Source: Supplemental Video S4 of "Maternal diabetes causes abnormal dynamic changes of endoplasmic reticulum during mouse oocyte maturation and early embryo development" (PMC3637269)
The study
The authors use live confocal imaging to follow the endoplasmic reticulum (ER) in mouse oocytes and early embryos, comparing control ICR females with females made diabetic by a single streptozotocin injection.

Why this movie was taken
It is the control recording for the early-embryo part; a separate movie covers the diabetic group. A live zygote from a control (non-injected) female, collected at the one-cell, pronuclear stage, is filmed in culture on a spinning disk confocal microscope. Four panels show the same field: top left, blue, Hoechst 33342 (DNA); top right, green, ER Tracker Green (ER); bottom left, transmitted light (the paper calls it phase contrast); bottom right, merge. Parts of neighbouring cells are at the edges. The red clock reads h:min:s, from 00:00:00 to about 12:20:20. There are 38 frames, so about 20 min apart by the clock, although the caption says every 30 min for 13–15 h. No scale bar is visible.

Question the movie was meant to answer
How is the ER distributed in a control zygote, and does that distribution change over time during early development?

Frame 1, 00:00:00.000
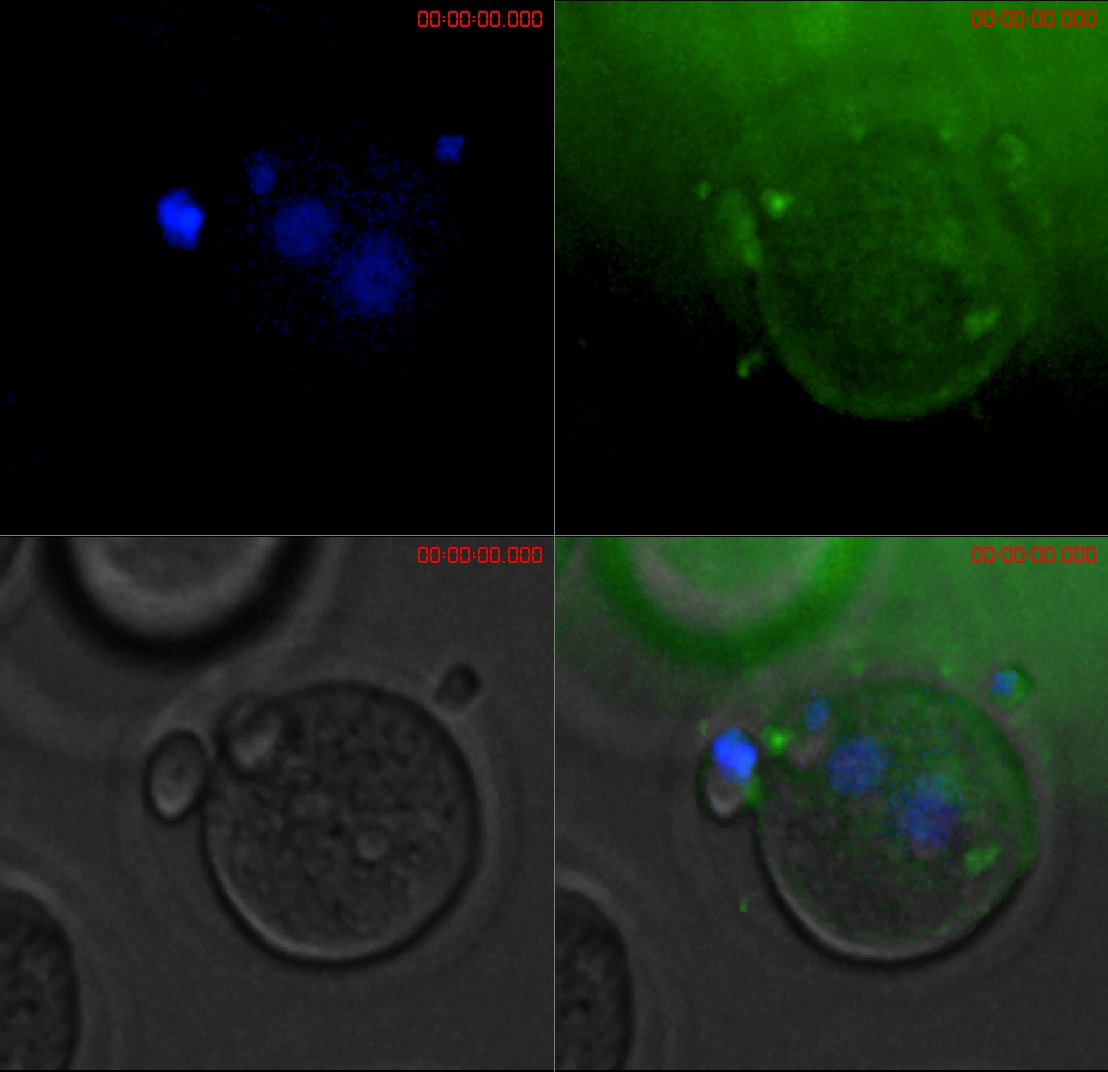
A fertilized mouse egg is preparing for its first division, with maternal and paternal genomes still in separate pronuclei. Its ER makes membrane and secretory proteins and stores the calcium whose release drives egg activation. In other mouse work, cortical ER clusters typical of the mature egg disperse after fertilization, and ER gathers around the pronuclei and later the mitotic spindle. This recording asks how a control zygote arranges its ER as it passes through that cycle, as the baseline for diabetic mothers.

The zygote is in interphase: Hoechst shows two large, faint, diffuse pronuclei, meaning decondensed chromatin, and round bodies within the cytoplasm in transmitted light are probably their nucleolus precursors. The pronuclei lie close together, so they have probably migrated toward each other already. The smaller, nearer the polar bodies, is probably maternal. Compact, brighter DNA marks one polar body; a fainter spot belongs to a probable second, and a small DNA-containing body on the far side is of uncertain origin.

ER Tracker is spread finely through the cytoplasm, with a modest cortical rim and a few bright clumps, but no clear ring around the pronuclei. Strong haze across one side makes regional intensity comparisons unreliable.

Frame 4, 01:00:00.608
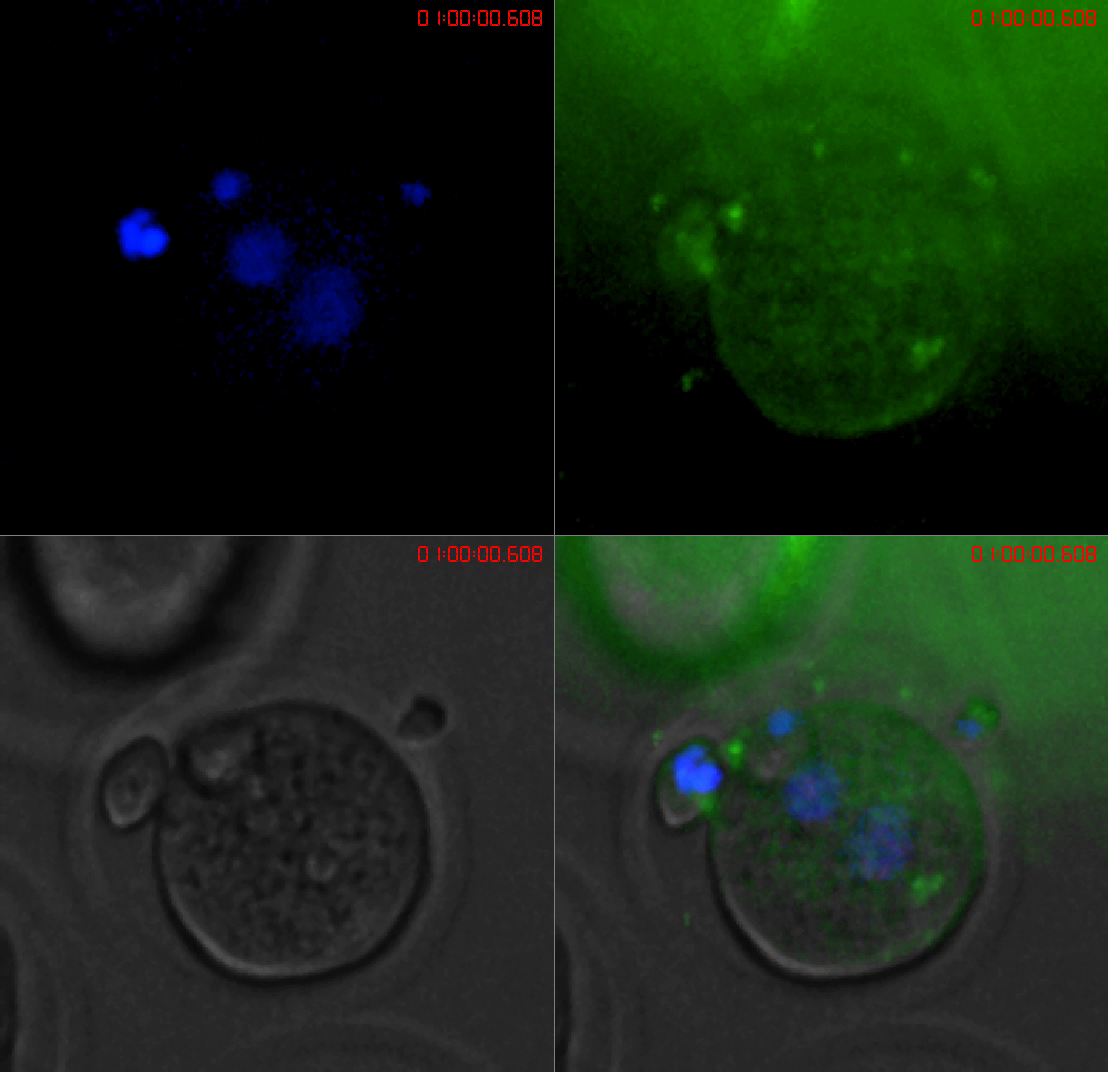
The zygote is still in interphase, and its two genomes remain in separate pronuclei. Both stay round and diffusely labelled by Hoechst, with no condensing chromosomes and no sign that the nuclear envelopes have broken down. The pronuclei keep the same spacing over the hour, which fits the earlier idea that most of their migration was already over, although a pause is also possible. In other mouse zygotes this long pronuclear phase includes DNA replication and early embryonic transcription, but Hoechst intensity here cannot show which stage has been reached.

The ER likewise holds its arrangement: a fine network through the cytoplasm, a thin cortical rim, and the same persistent clump near the cortex on the side away from the polar bodies. The ER Tracker signal brightens and fades between time points without redistributing, so I read no reorganization into it. ER still does not visibly concentrate around the pronuclei; probably any larger rearrangement awaits mitotic entry.

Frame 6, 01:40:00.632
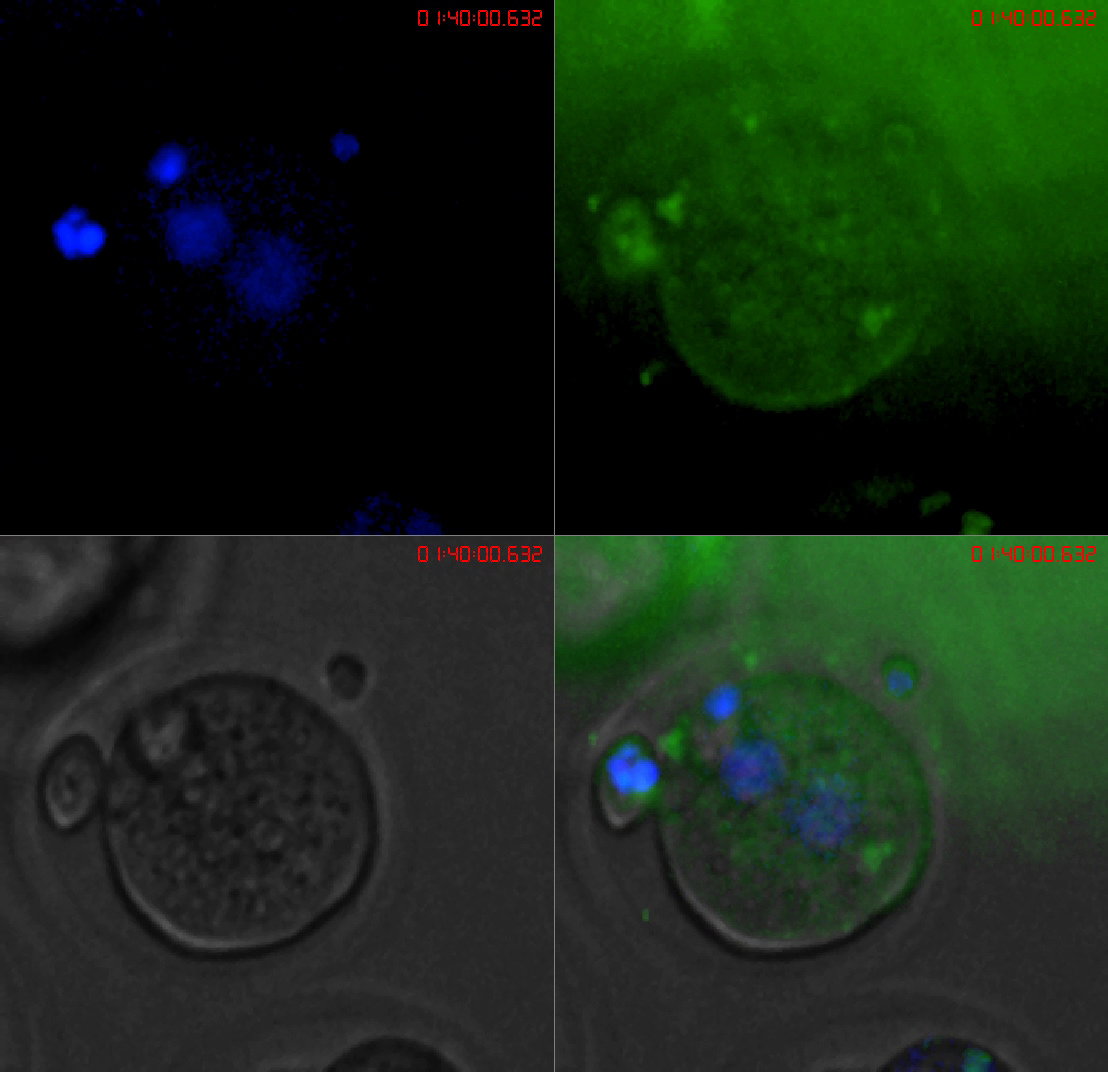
The zygote stays in interphase, and over these 40 minutes neither its genomes nor its ER reorganizes. The whole group of cells drifts together, so I read positions relative to the zygote. Measured that way, the two pronuclei keep their spacing, and their Hoechst signal stays diffuse, with no condensing chromosomes. That continued hold strengthens the idea that they have finished, or nearly finished, approaching each other and are waiting for mitotic entry.

The ER remains a fine cytoplasmic network with a thin cortical rim, and its bright clump keeps its place beside the larger pronucleus, between it and the cortex. A clump this stable is probably anchored or an inert aggregate rather than flowing ER.

The probable second polar body's DNA looks brighter, most likely because it has come into better focus. The small DNA-containing body on the far side keeps the rounded ER Tracker outline that it has shown in most frames since the start, so it is probably a membrane-bound fragment or small cell outside the zygote, still intact; its origin remains unknown.

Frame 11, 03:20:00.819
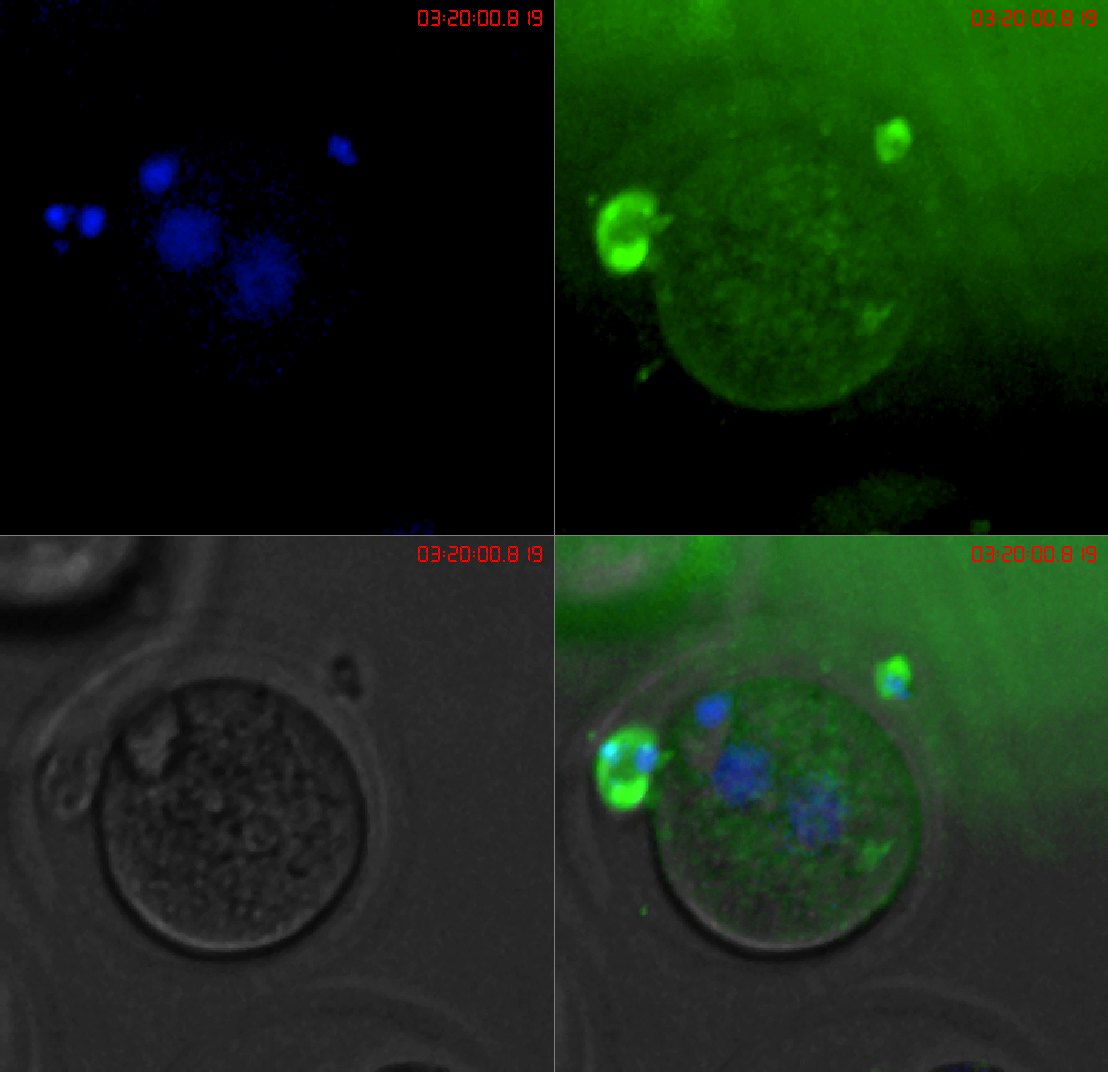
The zygote stays in interphase while the small cells beside it appear to be dying. The small body on the far side goes first: by 02:20 it loses its round outline in transmitted light and ER Tracker flares within it. By 02:40 the polar body with the clustered DNA follows, as its sharp outline fades, its ER Tracker signal jumps, and its DNA, already pulling into two lobes, lies as two compact masses plus a speck. Both changes appear between successive frames and then persist, unlike the earlier fluctuations. Probably their membranes failed, letting dye bind exposed membranes, so the brightness need not mean more ER. Mouse polar bodies commonly degenerate, often by apoptosis; division is a weaker explanation for this DNA splitting.

The zygote shows no such flare, so this looks local. Its outline becomes slightly rounder, but its pronuclei remain diffuse and separate, and its ER stays a fine network without a perinuclear ring. The clump holds its place but looks thinner, perhaps only through focus.

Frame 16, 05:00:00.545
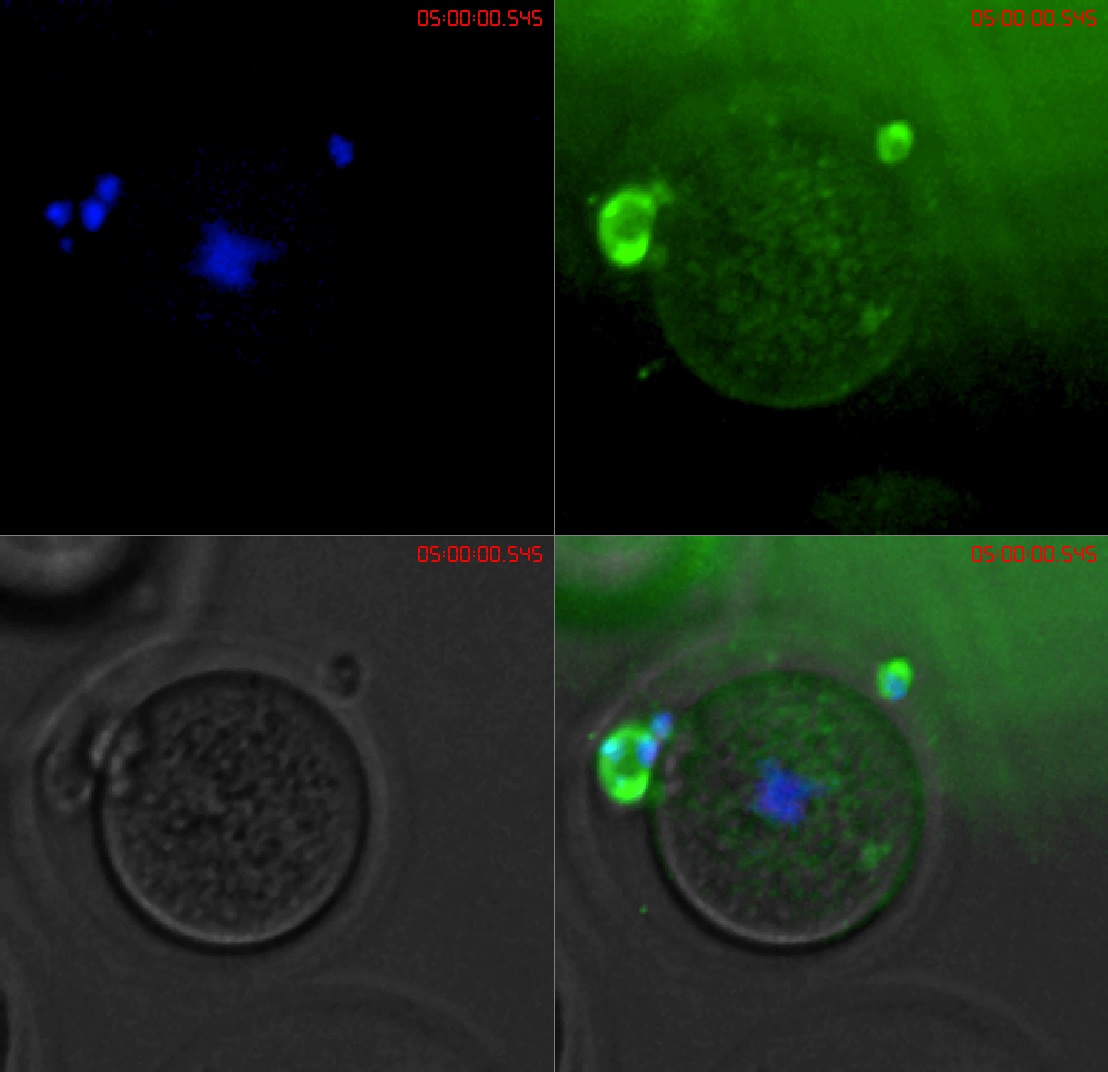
The zygote has entered its first mitosis and brought the two parental genomes together. At 03:40 both pronuclei are still diffuse. By 04:00 the larger one, probably paternal, has collapsed into a compact, brighter Hoechst mass, while its neighbour stays round until it too condenses by 04:20. The nucleolus-like bodies also vanish, so the nuclear envelopes have very probably broken down. At 04:20 the chromosomes form a bridged pair of masses. By 04:40 most lie in one mass near the cell centre, but two faint pieces trail where the smaller pronucleus had been; by 05:00 they are gone from there, so these late chromosomes have probably joined the irregular central mass. This fits spindle-driven congression in prometaphase; other mouse work finds two initial spindles, one per genome (PMC8563290), but microtubules are unlabelled here.

The smaller pronucleus stands out as an ER-poor disc by 03:40 and more clearly at 04:00, probably because better focus shows that an intact nucleus excludes ER. The grain of the cytoplasmic ER looks slightly stronger, but no spindle-shaped enrichment forms, which weakens my expectation of a large rearrangement at mitotic entry. Its clump persists.

The probable second polar body shifts off the zygote's edge to lie beside the dying one, perhaps displaced as the zygote rounds up.

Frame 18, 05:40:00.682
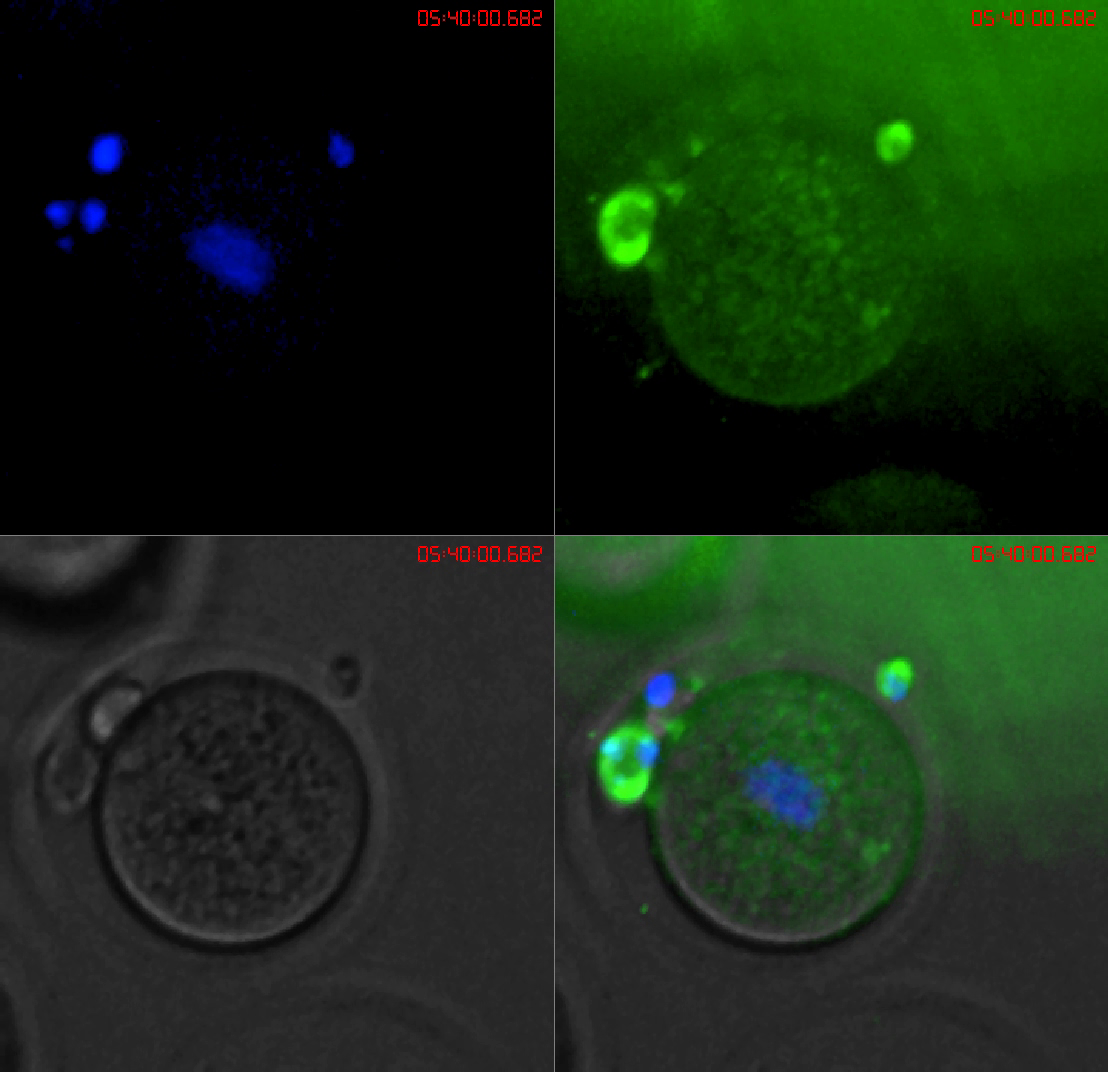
The zygote is finishing the alignment of its joined parental genomes and may already be starting to separate them. At 05:20 the Hoechst mass has drawn in its projecting arm and is compact and nearly round. By 05:40 it is smoother and stretched: its long axis has grown by about 30% while its width has shrunk slightly. A metaphase plate that turns or tilts into view would look like this, and so would early anaphase with the two sets not yet resolved. No gap between sets is visible, so the frames do not decide. The long axis points roughly toward the polar bodies. An edge-on plate would put the spindle across that axis; early anaphase would put it along the axis, so the two readings predict cleavage planes at right angles.

The ER still shows no distinct spindle-shaped enrichment, and at 05:20 it is at most slightly sparser over the chromosomes. Stained mouse zygotes in other work show a granular ER layer around the first spindle (PMC3039677), so a thin layer may be missed here. The fine, slightly grainy network, cortical rim and clump all persist.

The probable second polar body moves away from the dying one along the zygote's surface by 05:40. Its DNA is bright and compact, yet it lacks the strong ER Tracker flare, so its membranes are probably intact.

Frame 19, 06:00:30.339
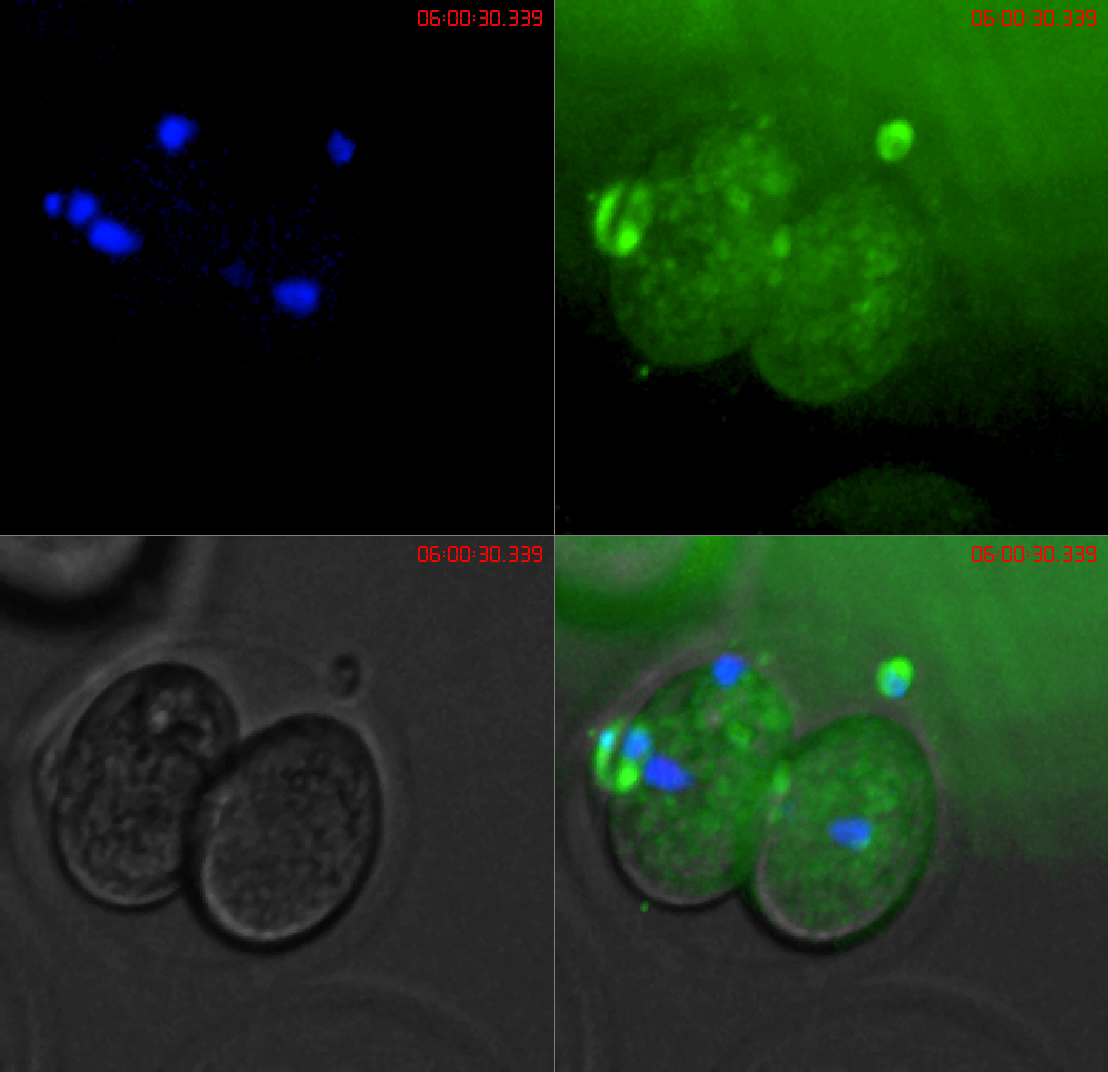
The zygote has divided: within 20 minutes it has separated its chromosomes and cleaved into two similar-sized blastomeres. The first pronucleus condensed between 03:40 and 04:00, so mitosis took roughly 1 h 40 min to 2 h 20 min, near the 90–120 min reported for this unusually long first division in mice (PMC5575289). Hoechst now shows a compact mass in each cell, one central, the other near the outer cortex beside the dying polar body. The chromosomes are still condensed, so this is probably telophase; an intercellular bridge may persist. A faint DNA spot lies on the line between the sets, about two-thirds of the way from the set beside the dying polar body. It is probably a lagging chromosome or fragment, which could form a micronucleus.

The sets separated almost along the long axis of the 05:40 mass, so that mass was probably entering anaphase or was a strongly tilted plate.

Both daughters inherit a cytoplasm-wide ER network, now patchier and about a third brighter in ER Tracker, while the surrounding haze barely rises. ER can hardly grow that much in 20 minutes, so the new cell shapes, their position in the focal plane or dye uptake more probably explain it. No clear ring surrounds the DNA, and the old clump is no longer distinct. A bright ER Tracker spot at the cell interface may be membrane trapped by the furrow. The probable second polar body has moved across one blastomere toward the furrow, probably displaced by the shape change.

